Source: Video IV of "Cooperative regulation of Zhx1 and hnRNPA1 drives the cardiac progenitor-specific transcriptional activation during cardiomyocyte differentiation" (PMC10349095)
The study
The authors change the level of Zhx1 in mouse and human embryonic stem cells (knockout, knockdown or overexpression), differentiate the cells towards cardiomyocytes in a dish, and compare the resulting cultures.

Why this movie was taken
Videos III and IV are cited together for the human experiment, in which H9 human embryonic stem cells carrying shRNA against ZHX1 (delivered by lentivirus) were differentiated on Matrigel with CHIR99021, then IWP2, then RPMI/B27 medium. The file has no descriptive caption or label; from the order of the videos this is probably the ZHX1-knockdown culture and Video III the control, but that is not stated. Single panel, transmitted light (looks like phase contrast), no fluorescent marker, showing a dense layer of cells. Day of differentiation, frame interval, duration and scale are not given; many frames are duplicates (about 332 distinct of 669).

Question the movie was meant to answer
Does the differentiated culture show contractile movement, and if so where in the field, how strongly and how regularly?

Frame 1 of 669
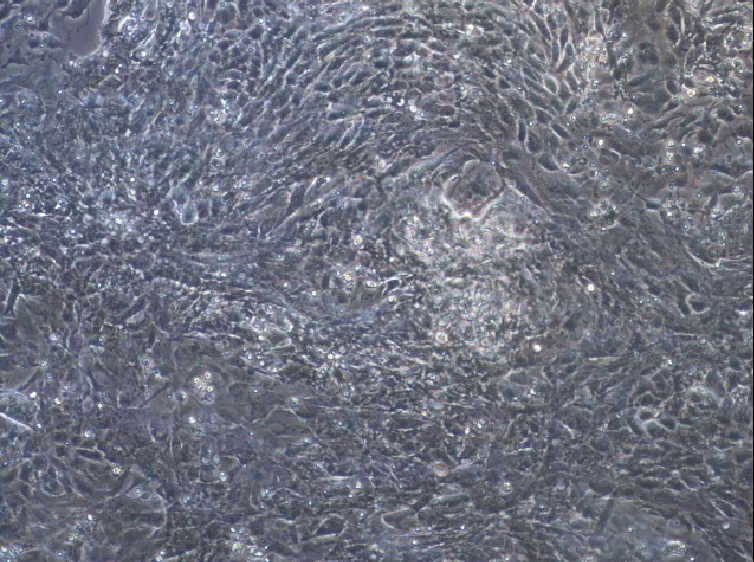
The culture is a dense, mixed sheet descended from human embryonic stem cells that were pushed toward heart muscle: CHIR99021 activates Wnt signalling to induce mesoderm, then IWP2 blocks Wnt secretion so that cardiac progenitors can form. In other cultures made this way, the resulting cardiomyocytes beat spontaneously: an action potential opens L-type calcium channels, the sarcoplasmic reticulum adds more calcium, and sarcomeres shorten, while gap junctions pass the excitation on so that neighbours contract together. The experiment asks whether cells with altered ZHX1, probably knocked down here, reach that working state, and over how much of the sheet.

The cells have already organised unevenly. Elongated cells align in curving bands that sweep around a thick, phase-bright mound capped by a compact clump, where cells have probably piled up in layers. Broader, flatter cells spread through the region in the close-up, and could be non-muscle cells, such as fibroblast-like derivatives, though shape alone cannot settle this. Small refractile round bodies scattered over the sheet are probably dead or detached cells, common during this protocol. A cell-free gap remains at one corner. A single frame cannot show beating, and alignment does not prove muscle identity; contraction must appear as repeated, recoiling displacement.

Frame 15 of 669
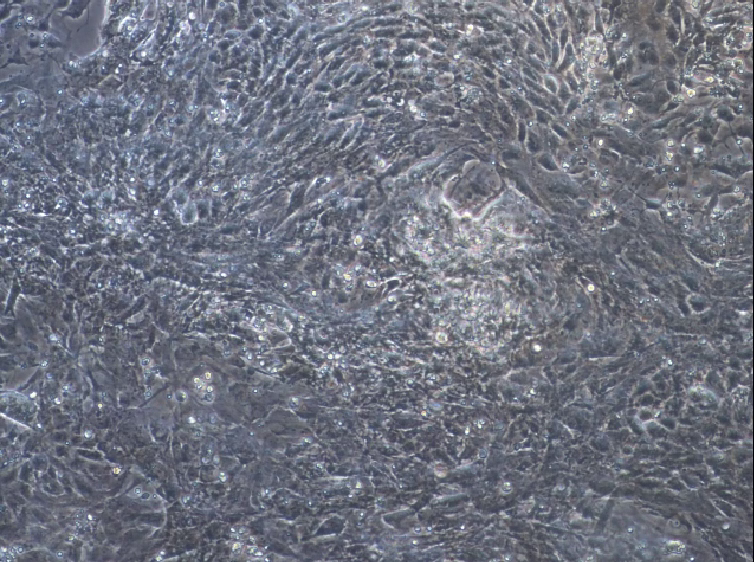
The sheet stays mechanically quiet over this short stretch, with no shortening and recoil that would mark a heartbeat. The compact clump, the bright mound beneath it and the curving bands of elongated cells keep their positions. In the close-up, the cluster of refractile bodies stays put relative to the flat cells around it. Those bodies rest on the layer and would probably be carried along if cells underneath contracted, so they make useful markers. The faint texture changes in the close-up resemble compression flicker and give no consistent direction of pull.

This does not yet show that the culture cannot beat. With the real time between frames unknown, the interval could fall within a diastolic pause between spontaneous action potentials. Equally, these cells may lack pacemaking activity or working sarcomeres, or contract too weakly to move their neighbours.

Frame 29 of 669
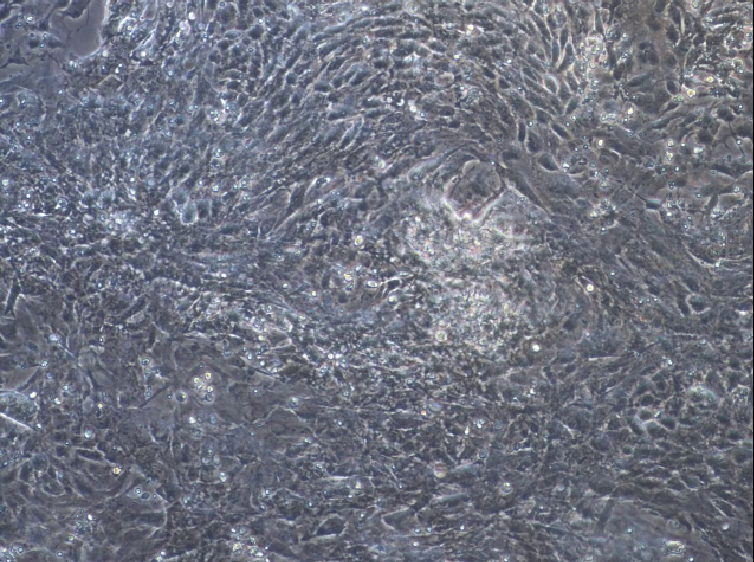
Muscle cells in the mound have contracted. The bright tissue that was at rest at frame 15 starts to shorten at about frame 27 and is held in the shortened state here. The upper margin and the cells beside the compact clump move down and inward, the lower cells move up, and the far flank moves in from its side, so the displacement converges on the waist between the two bright lobes. The shift is small, about 1% of the width of the moving area, but it is coherent, and the sheet a short way beyond the mound stays put. A focus change or vibration would move everything together, and compression flicker would not point inward from all sides.

This is what shortening sarcomeres would do in a layered group of cells held together by junctions. Nearly all of the mound moves at once, so excitation probably spreads quickly through gap junctions, as it does in other cultures of this type. The compact clump itself hardly moves, although its lower margin is dragged, so it is probably passive or stiffer. Cells near the edge of the field below the mound and a small group beside the mound also shift slightly. They may have their own muscle or may be pulled. Relaxation has yet to be seen, and one event gives no rhythm.

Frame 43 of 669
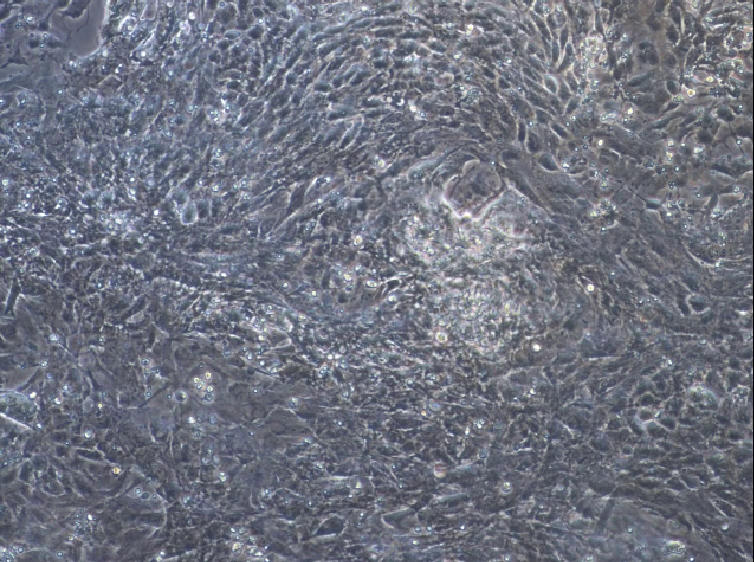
The mound has relaxed, which completes one heartbeat-like cycle. Its cells stay shortened until about frame 35, then slip back in steps, and by about frame 41 they have regained nearly all of their resting position. The shortening therefore lasts about a dozen frames. Elastic recoil along the same path is what separates a contraction from drift. In cardiomyocytes it would follow calcium being pumped back into the sarcoplasmic reticulum and cross-bridges letting go, though no calcium signal is recorded here.

The refractile body at the mound's lower edge is drawn toward the mound during the contraction and released again, so the pull reaches material attached at the border. The flat cells beyond it and the upper bands of elongated cells barely move.

A second, much weaker site appears beside the cell-free gap, where cells shift by about a quarter as much from about frame 33 and have largely returned here. They start some six frames after the mound, with still tissue in between. This could be delayed conduction or a separate pacemaking group. One cycle cannot decide, and regularity is not yet measurable.

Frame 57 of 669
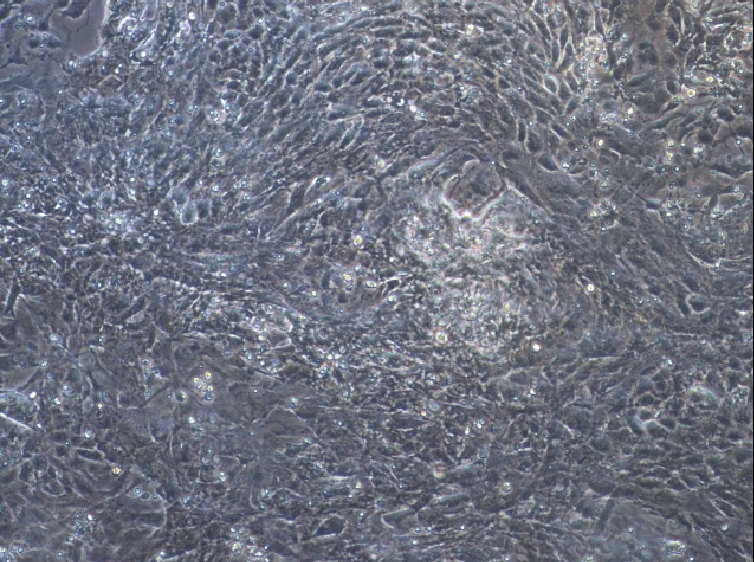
The contracting mound is in diastole. From frame 43 its cells settle through the last small fraction of their return, and then the clump's lower margin, the bright lobes and the cells beside the gap all hold their resting places. Only fine texture changes remain, here and among the broad, flat cells, as compression would produce.

A quiet stretch after a complete contraction and relaxation fits spontaneously active cardiomyocytes between action potentials. In such cells the membrane would slowly depolarise toward threshold during this time, but nothing in the movie reports voltage. The pause already lasts longer than the contraction did, so the cells spend more time relaxed than shortened. Whether the beat repeats, and at what interval, is still open.

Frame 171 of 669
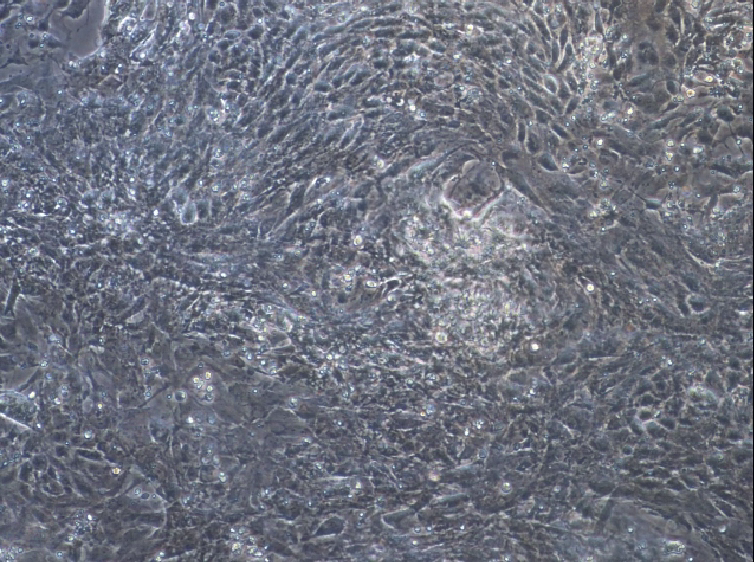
The mound beats repeatedly. Since the last quiet view it has contracted and recoiled twice, starting at about frames 93 and 155, and it is back at rest here. With the first beat at frame 27, the intervals are 66 and 62 frames. The cells are displaced by the same amount and in the same inward directions each time, about 1% of the width of the moving area. Such repetition at one site is what a coupled group of cardiomyocytes driven by a spontaneous pacemaker would give.

The patch of cells near the edge of the field below the mound, a small group beside the mound and some of the flat cells shift more weakly, within a few frames of it. Cells beside the gap also contract twice, but their timing slips: they start with the mound the first time and about a dozen frames ahead the second. A passive tug from the mound could not come first, so this group probably has its own pacemaker and is poorly coupled across the still cells between them.

The loose body at the mound's lower edge is pulled in and released at each beat while also creeping slowly toward the mound. The cells have not visibly divided or crawled, so the recording probably spans seconds to minutes.

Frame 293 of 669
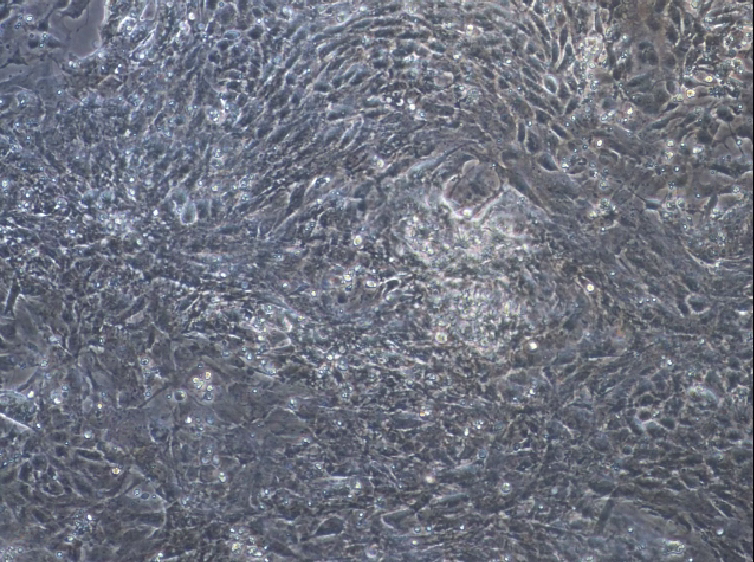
The mound keeps its rhythm, contracting at about frames 215 and 277, 60 and 62 frames after the preceding beats, and it has relaxed again here. The strength is unchanged from earlier beats. The first of these contractions is held at under half its extent for a few frames before reaching full shortening. That could mean part of the mound was excited late, but both lobes show the step and duplicated frames make timing this fine unreliable.

The cells beside the gap start with the mound at the first beat and about six frames ahead of it at the second. The lead therefore keeps changing, which still favours a separate pacemaking group over one wave conducted at a fixed delay. The weaker patches below and beside the mound stay closely timed with it, so they are either electrically coupled to it or pulled along.

The refractile body at the mound's lower edge is tugged inward at each beat and springs back, but to a position slightly nearer the mound each time. Two processes act on it: transient pull from the tissue, and slow drift that also carries other loose bodies the same way.

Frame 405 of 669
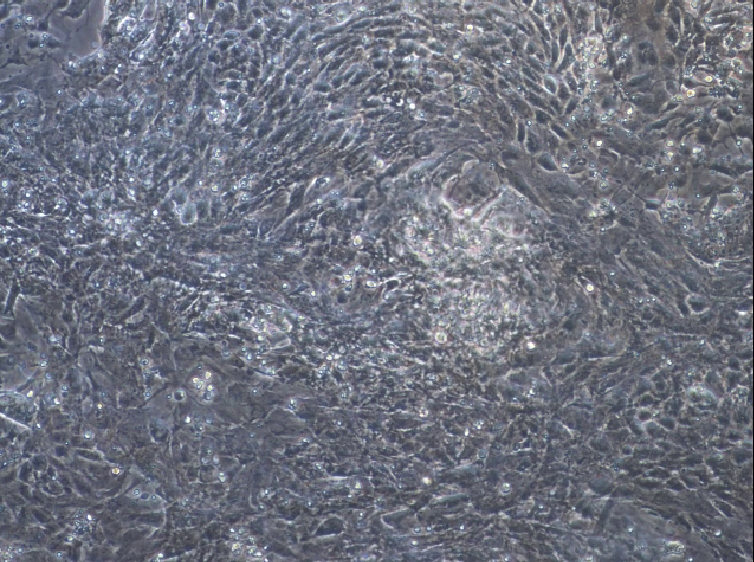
The mound goes on doing regular mechanical work. It contracts at about frames 335 and 393, both 58 frames after the beat before, and this view falls just after the second relaxation, which is why the tissue looks still. The rhythm has become slightly faster than the 66 and 62 frames of the first beats, while the extent of shortening has not fallen. Warming, recovery after handling or normal wandering of the pacemaker could each explain a small change, and the movie cannot choose.

The group beside the gap again contracts first, about 6 and then 10 frames ahead of the mound, and often shows a smaller second shift when the mound shortens. That second shift could be a passive tug, or a little coupling through the cells between.

Most of the sheet outside these sites stays passive. Loose refractile bodies, including one well below the mound, keep creeping slowly in one direction. Medium flow probably carries them, and this is separate from the beat.

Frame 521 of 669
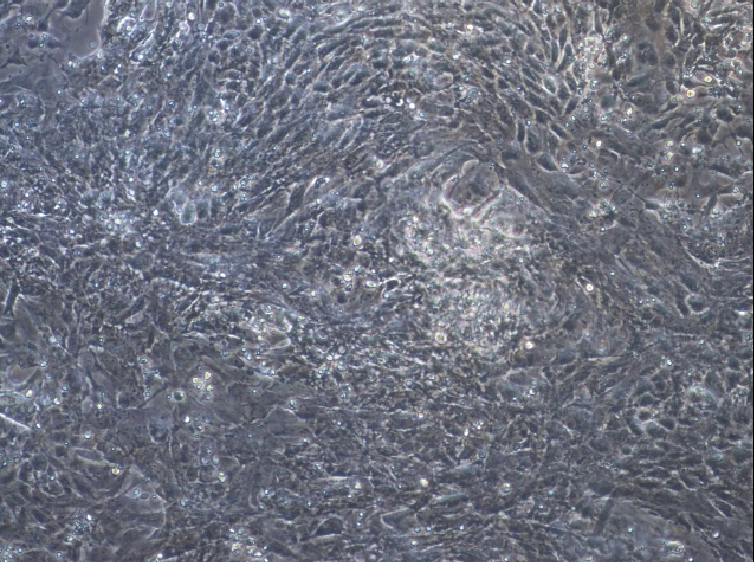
The mound beats twice more, at about frames 447 and 505, 54 and 58 frames after the preceding beats, and this view catches it freshly relaxed. Each contraction still draws both lobes toward the waist between them by about the same amount, so the group shows no sign of tiring and no beat has been skipped.

The compact clump remains nearly still while its lower margin is dragged down and released, so the pull comes from the mound beneath it. The cells near the edge of the field below the mound contract in step with it, with a little under half the displacement. The group beside the gap leads again, by about eight frames both times. A steadier lead than before could mean that the two sites have come to share a rhythm, or only that two pacemakers of similar rate happen to keep pace.

The loose body at the mound's lower edge is tugged and released with each beat as it creeps further. Muscle identity is strongly suggested by this repeated, recoiling motion, but without a marker the movie cannot tie its extent to ZHX1.

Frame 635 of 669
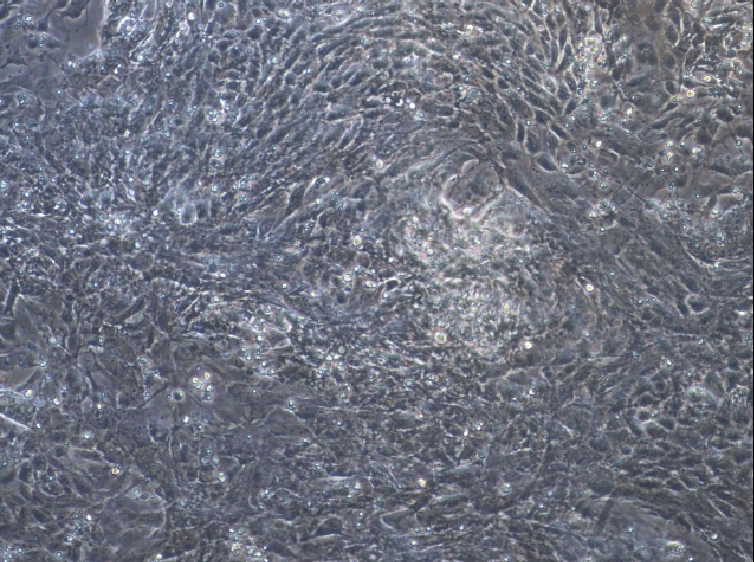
The mound completes its tenth and eleventh beats, starting at about frames 563 and 615, 58 and 52 frames after the beats before, and it has relaxed here. All eleven contractions displace the mound almost equally, and the intervals run from 52 to 66 frames with a mean near 59, shortening slightly over the recording. The mound spends roughly a fifth of each cycle shortened and the rest relaxed, so a few widely spaced views mostly catch it at rest.

The group beside the gap contracts about 12 and 8 frames ahead of these two beats. The area that moves clearly with the mound, together with the patch below it and the small group beside it, is only about an eighth of the field. The rest stays still or moves barely.

For the question asked, this culture does beat: regularly, locally and weakly in extent. The passive remainder may hold few cardiomyocytes, or cardiomyocytes that are uncoupled or immature. Troponin staining and calcium imaging would separate these, and a labelled control is needed before any of it is assigned to ZHX1.

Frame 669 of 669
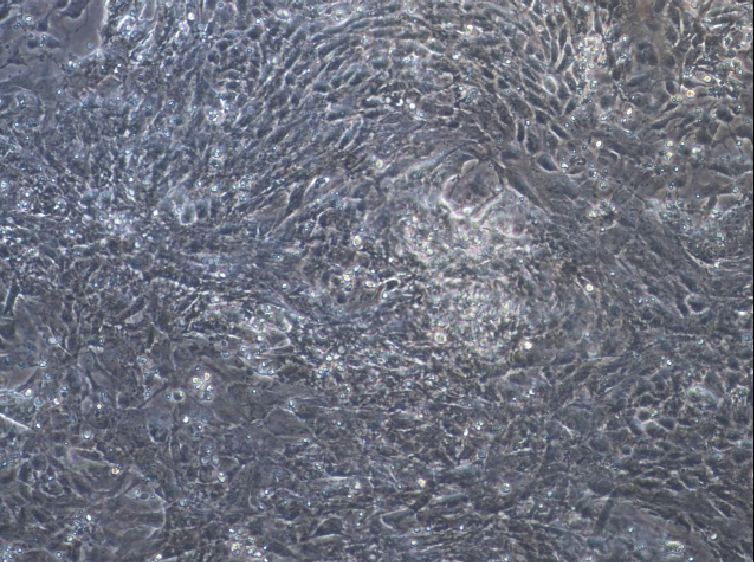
The mound stays relaxed to the end. Its last beat began at about frame 615, and at the usual spacing the next would fall just after the recording stops, so this quiet stretch is an ordinary diastolic pause and not a loss of rhythm. The clump, the bright lobes and the flat cells hold their resting places, apart from a softening of fine texture that compression would produce.

The cells beside the gap do move. They begin a further contraction at about frame 663 and reach nearly their usual displacement at the final frame, while the mound is still at rest. Shortening there with no shortening in the mound is the clearest sign that this group is not simply being pulled by it, and it continues the lead seen at earlier beats. The movie ends before this contraction relaxes and before the mound can be seen to answer it, so whether the excitation would have spread there stays open. The layer is intact throughout.

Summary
The protocol steers human embryonic stem cells through mesoderm to cardiac progenitors. In other cultures, cardiomyocytes made this way beat when action potentials trigger calcium release and sarcomeres shorten, with gap junctions spreading excitation. Here the bright mound contracts and recoils eleven times, starting at about frames 27, 93, 155, 215, 277, 335, 393, 447, 505, 563 and 615. Each time its cells converge on the waist between its two bright lobes by about 1% of the width of the moving area, hold for roughly a dozen frames and relax. The compact clump hardly moves, though its lower margin is dragged. Cells near the edge of the field below the mound, a small group beside it and some flat cells move more weakly within a few frames of it. A separate group beside the cell-free gap makes eleven small contractions and begins a twelfth at the end. Its first comes after the mound, and from about frame 271 each comes 6 to 12 frames before it. Loose refractile bodies creep slowly in one direction, and the one at the mound's lower edge is also tugged and released at every beat. With no clock, I cannot give real times or rates.

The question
Yes, the culture shows contractile movement. The main site is the mound, with weaker movement below and beside it and an offset site beside the gap. About an eighth of the field moves clearly, and the displacement is small but almost equal from beat to beat. The rhythm is regular: intervals of 52 to 66 frames, mean near 59, quickening slightly from about 64 to about 55. The same measurement gives no movement between pairs of resting frames. Compression refreshes accompany the beats, but they cannot explain inward motion from all sides with recoil. In Video III, the same approach finds beating over about three fifths of the field, roughly every 35 frames. This field therefore beats over less area, and less often if both movies play at the same rate. Neither file is labelled and each shows one field, so the difference cannot be assigned to ZHX1 knockdown.

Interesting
First, beating is confined to islands in a mostly still sheet. Few cells may have become cardiomyocytes, or many may be present but uncoupled or too weak. I am sure of the pattern and cannot choose the cause. Troponin staining and calcium imaging of the same field, with electrical pacing, would separate them.

Second, the group beside the gap starts out of step with the mound and its lead varies, at the end shortening while the mound is still at rest. It probably has its own pacemaker with weak or no coupling. I am fairly confident that its timing differs, since it was measured on a displacement only about a quarter as large. Voltage or calcium imaging at both sites, with and without a gap-junction blocker, would test it.

Third, elongated cells align in arcs around the beating mound. Repeated pulling could have organised them, or crowding could have done so before beating began. I am sure of the alignment and only guessing at the cause. Following cultures from before the first beat, with and without blebbistatin, and staining for troponin and vimentin would test it.

